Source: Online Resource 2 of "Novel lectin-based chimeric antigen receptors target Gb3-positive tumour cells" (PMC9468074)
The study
The authors build chimeric antigen receptors (CARs) that use Gb3-binding lectins as the antigen-binding domain, express them in primary human T cells, and test them on cells and membranes with or without the glycosphingolipid Gb3.

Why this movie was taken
Sorted human T cells were mixed with giant unilamellar vesicles (GUVs), cell-sized synthetic lipid vesicles without proteins, made of DOPC, cholesterol, Atto 647N-DOPE and 10 mol% Gb3. Two movies exist, one with Shiga-CAR T cells (Shiga toxin B-subunit as binding domain) and one with mock T cells (empty vector); the file does not say which this is. Live confocal imaging, 37 °C, 60x oil objective. Four panels, left to right: merge; T cells (green, CellTrace CFSE); GUV membranes (red, far-red Atto 647N); transmitted light. Clock in minutes at top left, 0 to about 39.6 min over 82 frames, about 0.5 min apart if evenly spaced. Scale bar 10 µm.

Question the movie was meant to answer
How do the T cells and the Gb3-containing vesicles behave towards each other over time, and does the shape of either change?

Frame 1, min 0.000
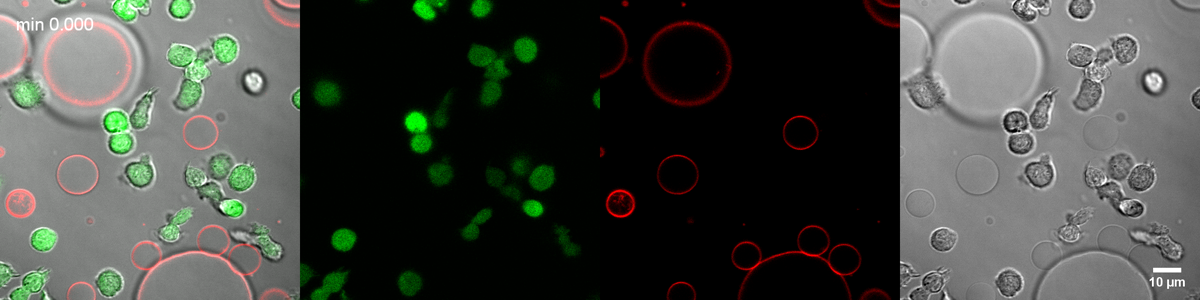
Living human T cells have been mixed with passive, protein-free membranes so that lectin-glycolipid recognition can be tested without the other ligands of a target cell. T cells crawl by actin protrusion and myosin-driven rear contraction, and CFSE, bound to their internal proteins, reports the cell body. The vesicles have no cytoskeleton, so membrane tension and osmotic balance set their shape, and any lasting deformation must come from outside forces or adhesion. If these are Shiga-CAR cells, the toxin B-subunit should bind Gb3, which can diffuse and gather at a contact; in other work, the soluble B-subunit clusters Gb3 and bends membranes inward. Mock cells lack this binding domain and should touch vesicles mostly by chance.

At the start, the Atto-labelled vesicles still have smooth, nearly circular outlines, from roughly 10 to 40 µm across, and one encloses smaller membranes. Some T cells are round, while others are elongated or bear protrusions, suggesting that part of the population is already polarised and probably motile. Several T cells cluster with one another. A few lie beside vesicles, but no vesicle is visibly flattened, indented or wrapped by a cell, so proximity alone does not show binding or reveal which cells these are.

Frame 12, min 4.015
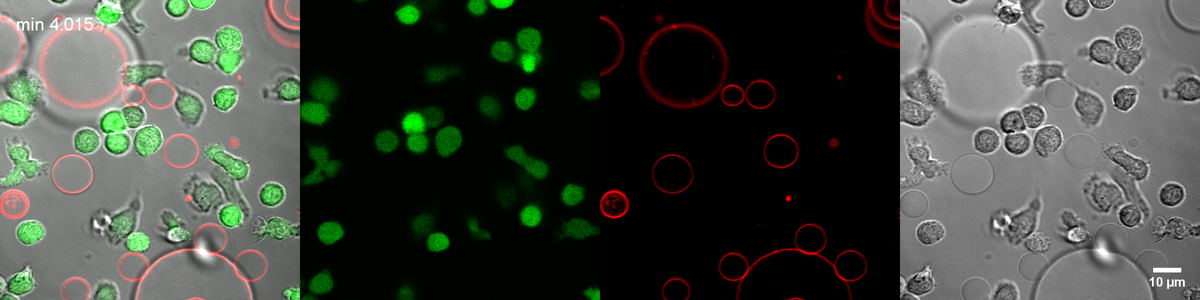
The T cells are crawling rapidly and gathering mainly with one another, while the vesicles remain passive. A strongly CFSE-labelled cell appears where an out-of-focus cell had been, is elongated by 0.73 min, bends and moves to a neighbouring group by about 2.2 min. It stretches, then shortens against that group, as expected if actin protrusion pulls the front forward and myosin contracts the rear. CFSE marks protein content, so its brightness does not show activation. Other cells seem to be still sinking onto the coverslip: out-of-focus bodies precede round cells joining the central pair, so that cluster's growth is probably partly sedimentation.

One elongated T cell now reaches the edge of the large upper vesicle, and two small vesicles have come to lie nearby. All these membranes keep circular outlines, without flattening, indentation or visible Atto enrichment at the contact. Any adhesion is therefore too weak or too recent to overcome membrane tension visibly, so Gb3 recognition remains undecided.

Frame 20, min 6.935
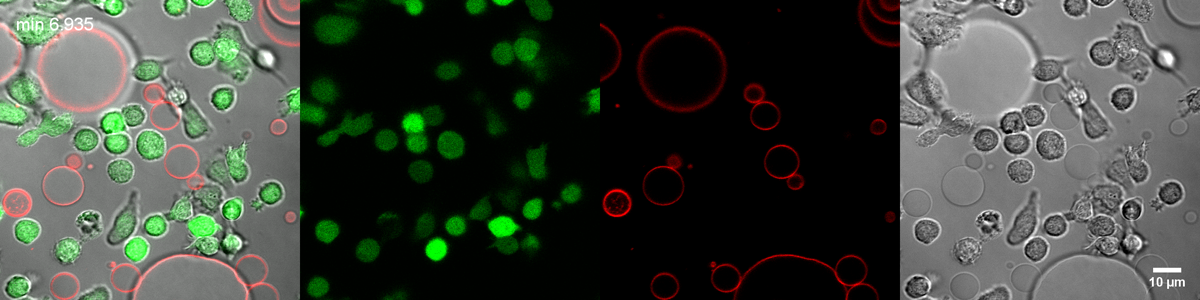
The T cells are now settling against vesicles as well as gathering with one another, but the vesicles yield no visible dent. Between the two large upper vesicles, a refractile body seen from 4.75 min becomes a broad, spiky, CFSE-labelled cell by 5.84 min, fits into the gap and stays beside both rims, its microvillus-like margin reaching their edges. An older round cell below it also lies close to the larger rim. Both rims remain circular, so contact alone does not show Gb3 binding.

Beside the large lower vesicle, a weakly CFSE-labelled cell advances about 20 µm in under 2 min. It stretches into a long strand against a strongly labelled round cell, then compacts against it, a speed that fits actomyosin-driven crawling. By 6.94 min the round cell has become angular and pointed, perhaps because it is polarising or being pulled. Sedimentation has firmer support: refractile, out-of-focus bodies at about 5.8 min are followed within a minute by in-focus round cells at the same places.

Small vesicles around the large lower one shift along its rim, probably through drift or pushing, but stay circular. Motile cells touching without spreading or Atto accumulation neither demonstrate Gb3 binding nor exclude weak adhesion.

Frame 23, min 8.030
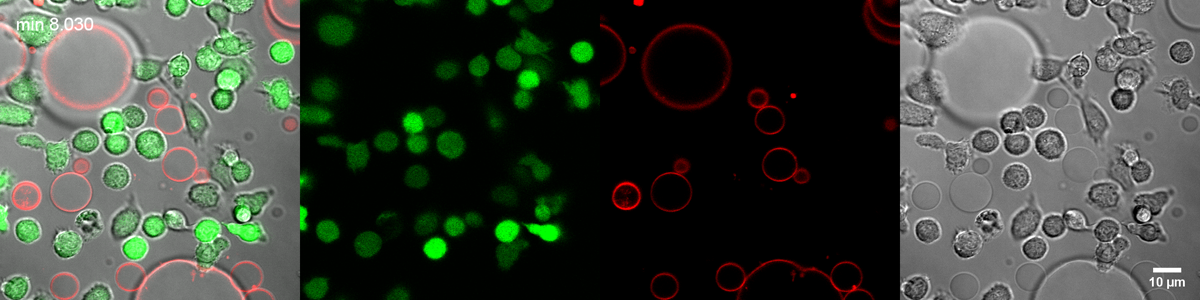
The T cells are now visibly deforming a vesicle for the first time. A weakly CFSE-labelled cell above the large lower vesicle spreads at 7.30 min, elongates toward the membrane and by 8.03 min has shortened with its tip over the rim. In the same interval the once-smooth arc flattens, then becomes notched and irregular, and small Atto-bright spots lie just inside it near the cell. The cell is probably pushing with actin protrusions or pulling through adhesions on a membrane slack enough to yield. Lectin-clustered Gb3 driving inward bending would also fit, but similar Atto-labelled threads floated inside this vesicle minutes before any cell reached it, so the spots may be old internal membrane rather than new tubules. Mechanical force alone could make the notch, so the cells' identity stays open. Vesicles elsewhere remain circular.

Settling continues: refractile bodies become strongly labelled, in-focus cells within about 22 s, and one is already elongated with a thin tip. The previously pointed bright cell rounds up again, so its angular shape was transient rather than stable polarisation.

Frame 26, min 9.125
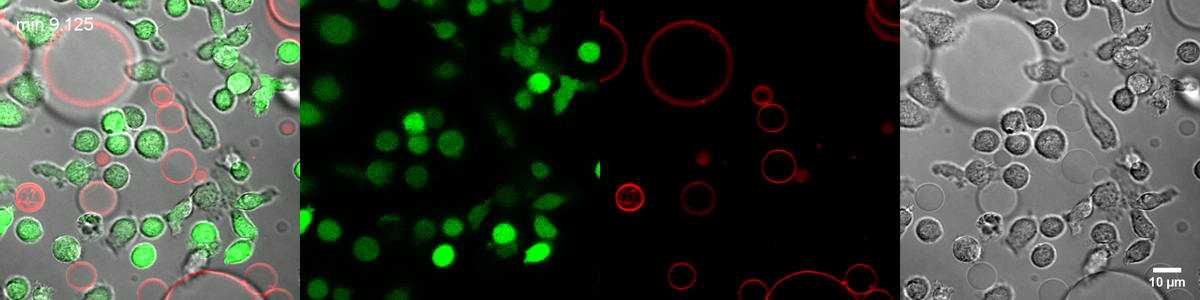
The large lower vesicle recovers from its deformation, which argues against stable wrapping or lasting inward bending there. Its rim is still notched at 8.40 min, but by 8.76 min the arc and its margin are smooth again, as the weakly CFSE-labelled cell above it shortens and loses its tip. The vesicle then shifts a few micrometres away. Membrane tension probably restored the curve once a transient push or pull ended. Brief, reversible adhesion remains possible, so the cells' identity stays open.

Several T cells nearby polarise within about a minute. A refractile round cell sends out short protrusions and becomes a spindle, while a round neighbour elongates and briefly trails a thin tail. The strongly labelled cell's thin extension moves from one end to the other and back, suggesting unstable polarity. A mid-sized vesicle and its small companion move together toward a round cell without flattening; other small vesicles shift similarly, so drift is likelier than capture.

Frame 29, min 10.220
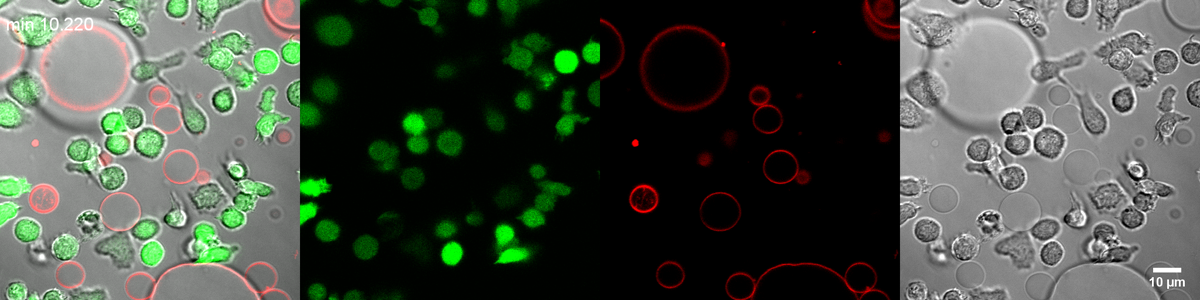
The T cells press on the large lower vesicle again, and one cell hands the contact over to another. At 9.49 min the weakly CFSE-labelled cell reaches the rim with several thin protrusions, and the arc beneath flattens and undulates. By 9.86 min that cell has compacted and most of the arc is rounded, which fits a slack membrane relaxing after a brief force. At 10.22 min a strongly labelled cell lies stretched along the same rim with no visible gap and its pointed end on the membrane. Lectin adhesion or simple pressing could hold it there; no clear Atto enrichment marks the contact.

A small vesicle slips into the gap between cells of the central group at 9.5 min and is still wedged there at 10.22 min, surrounded by moving cells rather than visibly engulfed. Beside the upper vesicle, a stretched cell shortens its body but keeps a long tail, consistent with forward contraction while the rear still adheres. The mid-sized vesicle blurs, then returns as a larger ring, probably by moving through focus rather than swelling.

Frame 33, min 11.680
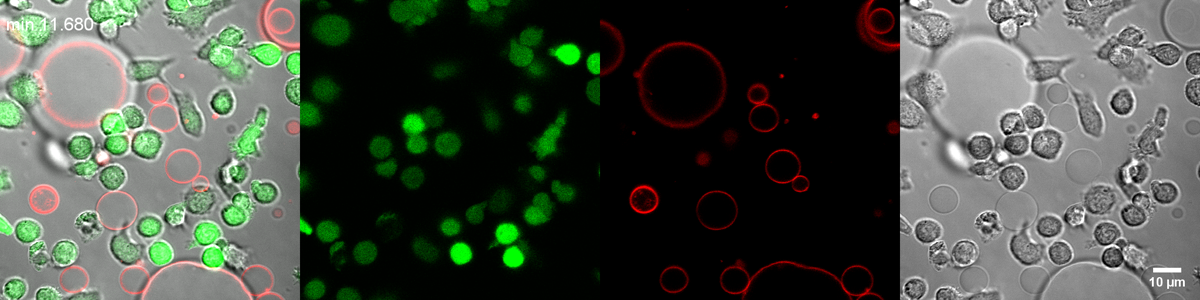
A strongly CFSE-labelled T cell now keeps hold of its place at the large lower vesicle's rim, so contact is lasting even though the dent beneath it varies. The cell stays within about 1 µm of the membrane throughout, first spindle-shaped, then round by 11.68 min. The upper arc kinks at 10.59 min, is smoother at 10.95, then flattens and undulates by 11.68. Varying actomyosin force on a slack membrane would explain the changing dent; adhesion may keep the cell seated, but nothing here shows whether Gb3 is involved. A second strongly labelled cell closes to about 1 µm as the vesicle drifts toward it. Neither is wrapped.

Near the right side, a brightly labelled T cell repeatedly reshapes a broad, ruffled end while a narrow stalk persists opposite. This suggests an unstable actin-rich front and an anchored rear, although the stalk may belong to a second cell. The cell beside the upper vesicle extends a thin front at 10.59 min, then draws in its long tail. Small Atto-bright spots over a cell appear only intermittently, so passing vesicles are as likely as captured ones.

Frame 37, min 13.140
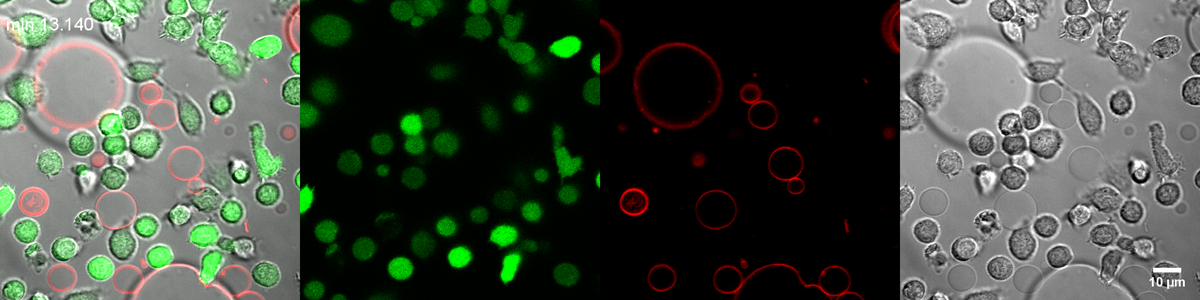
The T cells hold the large lower vesicle's deformation for longer than before. Its upper arc stays uneven in every view across the interval. From 12.41 to 13.14 min, the irregularity is concentrated as a notch, then a kinked stretch, where a strongly labelled cell changes from round to spindle-shaped, with its narrow end over the rim. This match in place and timing supports a polarising cell pushing or pulling the membrane. Earlier indentations relaxed within about 20-40 s, so sustained force or some adhesion is now more plausible, but without wrapping or clear Atto enrichment under the cell, Gb3 binding is still unproven. The upper vesicle stays circular despite its neighbours.

Near the right side, the ruffled cell's stalk is now continuous with its body in CFSE and bends with it, so it is probably that cell's own uropod. Its spiky front reaches a round T cell below. Two nearly immobile granular cells retain CFSE only in partial patches and may be damaged.

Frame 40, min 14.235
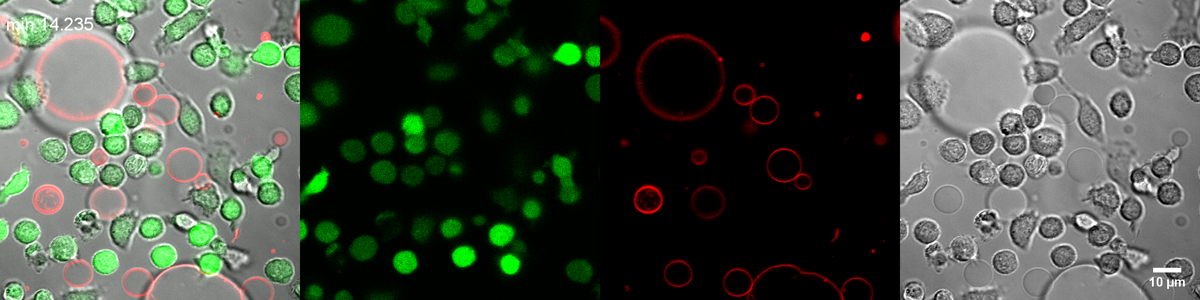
The T cell over the large lower vesicle's rim rounds up as the membrane relaxes, which again links the deformation to that cell's own force. The notch persists at 13.51 min while the cell is still tapered. By 13.87 min the cell is nearly round and only a shallow flattening remains, lasting to 14.24 min. The contact therefore lasts longer than the earlier ones but still does not become wrapping, and no Atto enrichment appears beneath it. The lower vesicles drift together by about 5 µm past cells that move less, which argues against firm tethering.

The ruffled cell draws its stalk-bearing body into a compact shape between 13.51 and 13.87 min, as expected from myosin-driven uropod retraction. A faint strand remains above it. By 14.24 min its CFSE signal joins that of the cell below, through either a new protrusion or overlap.

Two refractile cells become focused, labelled members of the central cluster, consistent with continued settling. The mid-sized vesicle's ring shrinks and dims, probably because it is moving out of focus.

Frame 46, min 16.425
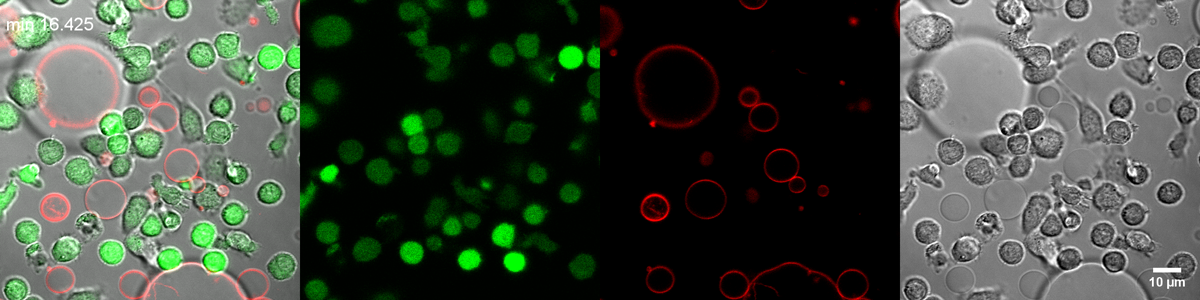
A strongly CFSE-labelled T cell pushes a pointed protrusion into the large lower vesicle, making the sharpest invagination so far. Its round body stays on the rim throughout; at 15.70 min the body is angular and its tip drives the membrane inward as a funnel about 4 µm deep, ending in an Atto-bright clump. By 16.06 min the cell is round again and only a short inward Atto-labelled stub and a shallow dent remain. An actin protrusion pushing on slack membrane explains the timing; lectin-clustered Gb3 favouring inward bending could assist it, and folded membrane alone could brighten the clump. The second bright cell also touches the rim from 15.3 min, over its own shallow flattening.

The vesicle at the far left, against which the wedged spiky cell is pressed, shrinks from a sharp ring to a blurred disc between 14.6 and 15.0 min. It probably rises as that cell works under its edge. The upper vesicle is still circular; a small Atto-bright body outside it at 16.06 min is followed by a spot on its rim, possibly a docking or passing vesicle.

A strongly labelled cell in the left group forks, extends thin tails in changing directions, then rounds up with little net travel, indicating unstable polarity.

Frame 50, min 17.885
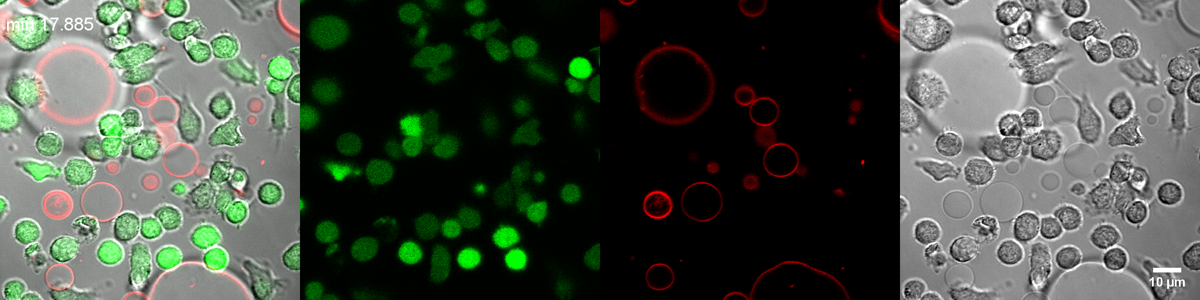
The T cells now deform the upper large vesicle on two sides, and only one side recovers. Beside its upper-right rim, weakly CFSE-labelled cells spread and extend spiky protrusions by 17.16 min, and at 17.52 min the membrane there is dented by nearly 2 µm. By 17.89 min that dent has gone, as expected if a protrusion pushed briefly on a slack membrane. At the opposite rim, where a spiky round cell has sat since the start, a notch about 1.5 µm deep appears by 17.16 min and is still present at 17.89. This longer contact, with the cell's fringe of microvilli over the membrane, fits adhesion as well as pushing. Atto spots on the rim are too scattered to show enrichment. The ring also narrows from about 30 to 25-28 µm, probably because the vesicle is tilting or rising rather than losing volume.

The lower vesicle is kinked at 17.16 min and smoother by the end, with both bright cells still on its rim. Near its left shoulder, a weakly labelled cell elongates and briefly narrows at mid-length, probably through cortical contraction. The strongly labelled left cell now travels about 10 µm, stretching and then spreading.

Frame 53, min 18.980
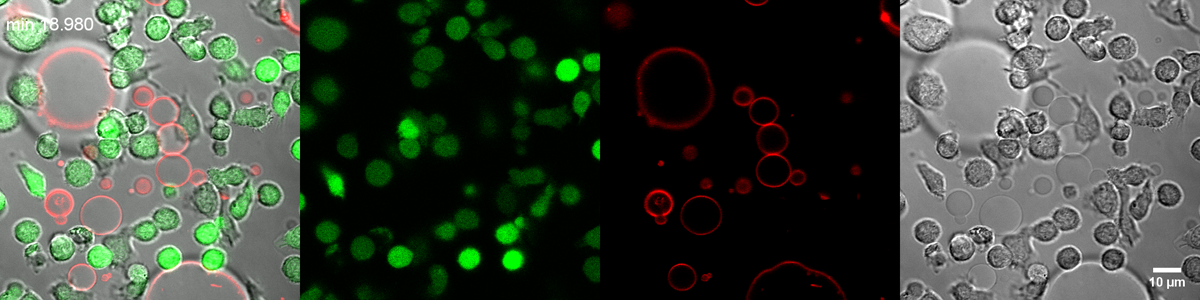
The T cells keep crawling, while a few stay seated on vesicles without wrapping them. Right of centre, an angular, weakly labelled cell reorients, broadens a ruffled front and travels about 10 µm in 1.1 min, as expected for actin-driven migration. It closes on a neighbour that sharpens into a teardrop with a short trailing tip. Below, another cell draws out into a thin, beaded strand by 18.25 min, then compacts to a round body with a small separate-looking bead, probably cortical contraction of a tail, though overlap is possible.

The upper vesicle rounds up at its right rim as the spiky cells there withdraw, but keeps a shallow dent of about 1 µm beside the spiky round cell at its left. The lower vesicle stays flattened where its two round, strongly labelled neighbours sit, and bulges gently between them. Dents that match seated cells suggest lasting contact, by adhesion or by confinement; neither reports Gb3 directly.

Several mid-sized vesicles now touch in a chain, as one comes into focus and the largest shifts. Their outlines stay round, so drift and weak contact are likelier than strong membrane-membrane adhesion.

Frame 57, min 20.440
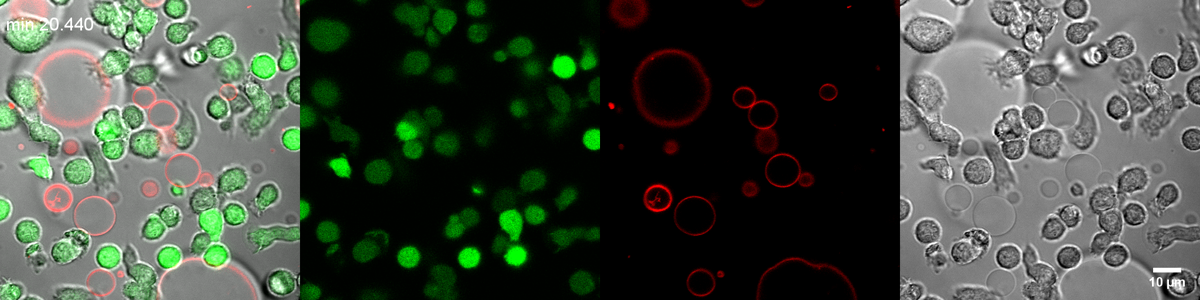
The T cells go on cycling between rounding and spreading away from vesicles, while those seated on the large ones hardly move. The two strongly labelled cells at the lower vesicle remain on its rim, each over a shallow dent about 1 µm deep that is still there at 20.44 min. At the upper vesicle's left, the spiky round cell stays against a dent that deepens to about 1.5 µm at 19.71 min. Cells holding position amid motile neighbours fits adhesion better than chance touching, although crowding could also pin them, and no clear Atto enrichment marks the contacts.

The strongly labelled left cell rounds into a compact, refractile body at 19.35 min, probably loosening from the glass as its cortex contracts. By 19.71 min it has re-extended with a tail, and it then broadens. The ruffled cell on the right turns its long axis and stretches downward, though a second cell may overlap it.

A small vesicle comes into focus after shifting about 7 µm toward a round T cell, then stays beside it for at least 0.7 min. It remains circular, so chance settling is equally plausible. One vesicle in the chain leaves focus while the others persist, supporting loose contact.

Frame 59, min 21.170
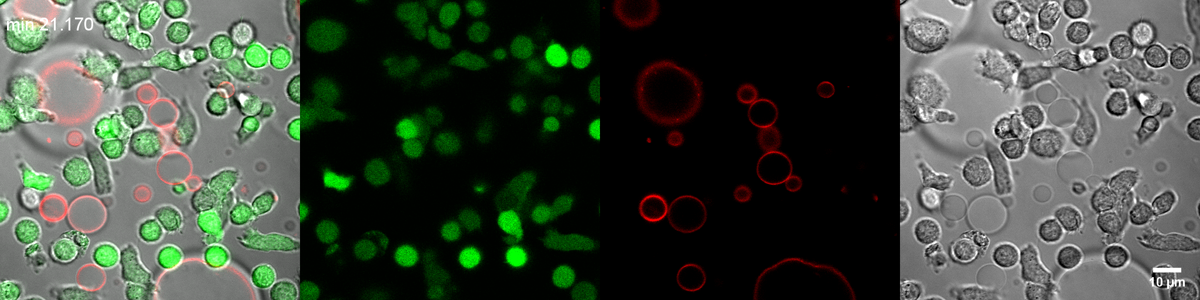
The T cells deform the upper large vesicle again, as a spiky, weakly CFSE-labelled cell spreads its front across the upper-right rim. The membrane is still nearly circular at 20.81 min, but by 21.17 min the arc nearest the cell is flattened, with a shallow kink. This again fits actin-driven protrusion pressing on a slack membrane. The Atto ring also narrows from about 27 to 23 µm, probably because the vesicle is being imaged nearer its top or bottom, perhaps lifted as cells spread beneath it, rather than losing volume. No clear Atto enrichment marks the contact.

On the right, the ruffled cell's downward stretch now resolves into two CFSE-labelled bodies, confirming the suspected overlap; the lower one is spiky at 20.81 min, then rounds with a short tail. The strongly labelled left cell stretches into a wedge and broadens again. A small vesicle stays circular beside a round T cell, so adhesion remains possible but weak. The lower vesicle still undulates without being wrapped.

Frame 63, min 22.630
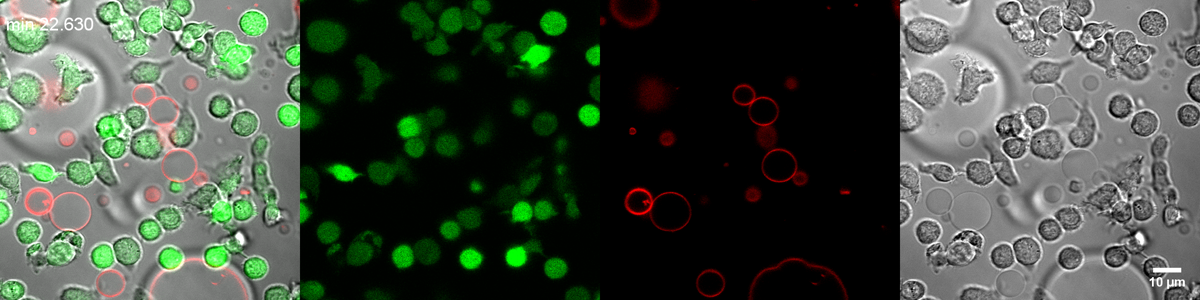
The upper large vesicle is probably being lifted as T cells crawl beneath it, which supports the earlier reading over volume loss. Its Atto ring narrows, fills into a disc at about 21.9 min and fades to a dim patch roughly 11 µm wide, as expected when the focal plane reaches its lower cap. Its broad outline persists in transmitted light, so it has not burst, and neighbouring vesicles stay sharp, so general focus drift is unlikely. Meanwhile the spiky, weakly CFSE-labelled cell spreads into an angular, ruffled shape beside and partly below it. Spreading beneath a vesicle needs no Gb3 binding, though adhesion is possible.

Near the top, a strongly labelled round cell sprouts protrusions, then stretches and becomes spiky within a minute. The strongly labelled left cell narrows to a teardrop, then a spindle pointing at a round neighbour. The lower vesicle still undulates without wrapping. One small vesicle gains an internal Atto-bright spot with no T cell visible there, so membrane debris or trapped vesicles may explain such spots.

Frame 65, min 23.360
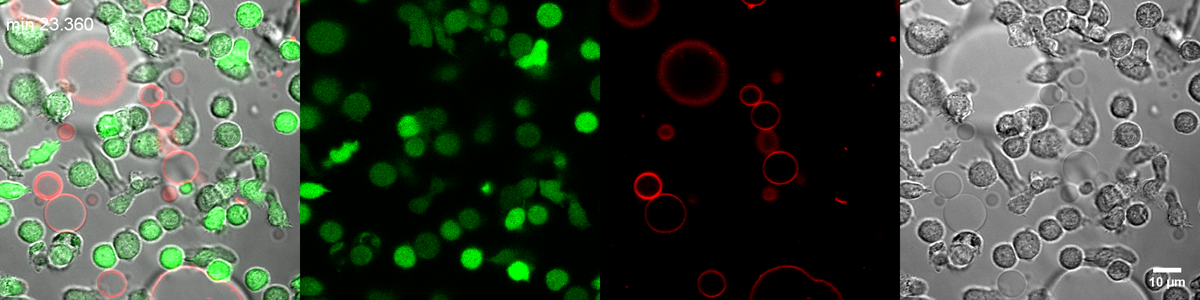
The T cell beneath the upper large vesicle withdraws and the vesicle comes back toward focus, which strengthens the lifting explanation. At 22.99 min the spiky, weakly CFSE-labelled cell has contracted into a body with a trailing extension, and by 23.36 min it is nearly round at the vesicle's edge. The Atto patch shifts about 15 µm away, then reopens as a round, blurred ring roughly 24 µm across, still narrower than the transmitted outline, so its equator lies above focus. The vesicle probably slid off and partly sank, so it was neither drained nor firmly tethered to that cell.

The lower vesicle's existing dent is now displaced by a cell that may itself be pushed. A weakly labelled cell spreads, then stretches between its two strongly labelled neighbours, as the right-hand one moves about 5 µm along and into the membrane, still round and still in contact. The rim kinks, then stays flattened there, without wrapping or clear Atto enrichment. Force from migrating cells therefore adds to whatever holds the bright cell on the rim.

A refractile body near the centre becomes an elongated, in-focus T cell within 22 s, consistent with continued settling.

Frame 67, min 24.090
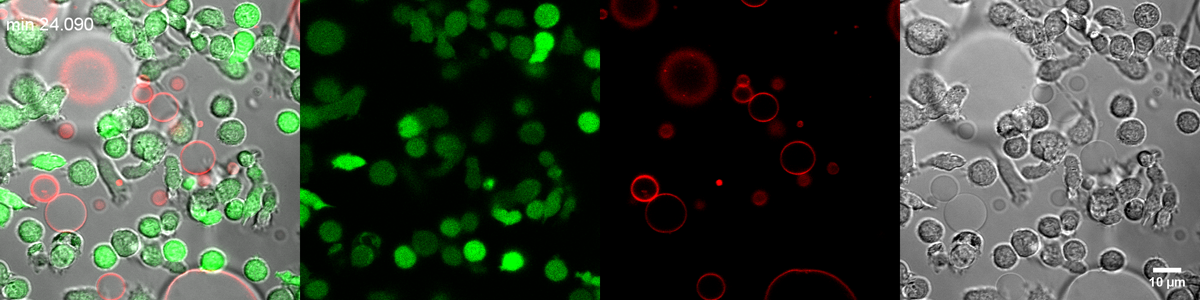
The T cells let the lower vesicle recover as one of them leaves its rim. At 23.73 min the weakly CFSE-labelled cell is still stretched between the two strongly labelled ones and the arc has a sharp notch, about 2.5 µm deep, under the right-hand cell. The left-hand bright cell has meanwhile separated from the membrane by 4-5 µm. By 24.09 min the weakly labelled cell is probably the faint round body beyond it, the vesicle has shifted about 4 µm to the right and the arc is smooth, although the right-hand bright cell still touches it. Contact alone therefore does not set the dent; squeezing or traction adds to it. The left cell's release after some ten minutes at the rim shows that its contact is not irreversible.

The upper vesicle's Atto ring narrows again, to about 20 µm, as the spiky cell re-spreads at its edge, consistent with renewed lifting; the transmitted outline stays near 37 µm.

A mid-sized vesicle drifts about 6 µm but stays circular. Nearby, a bright T cell elongates, then bends. Gb3 binding remains undecided.

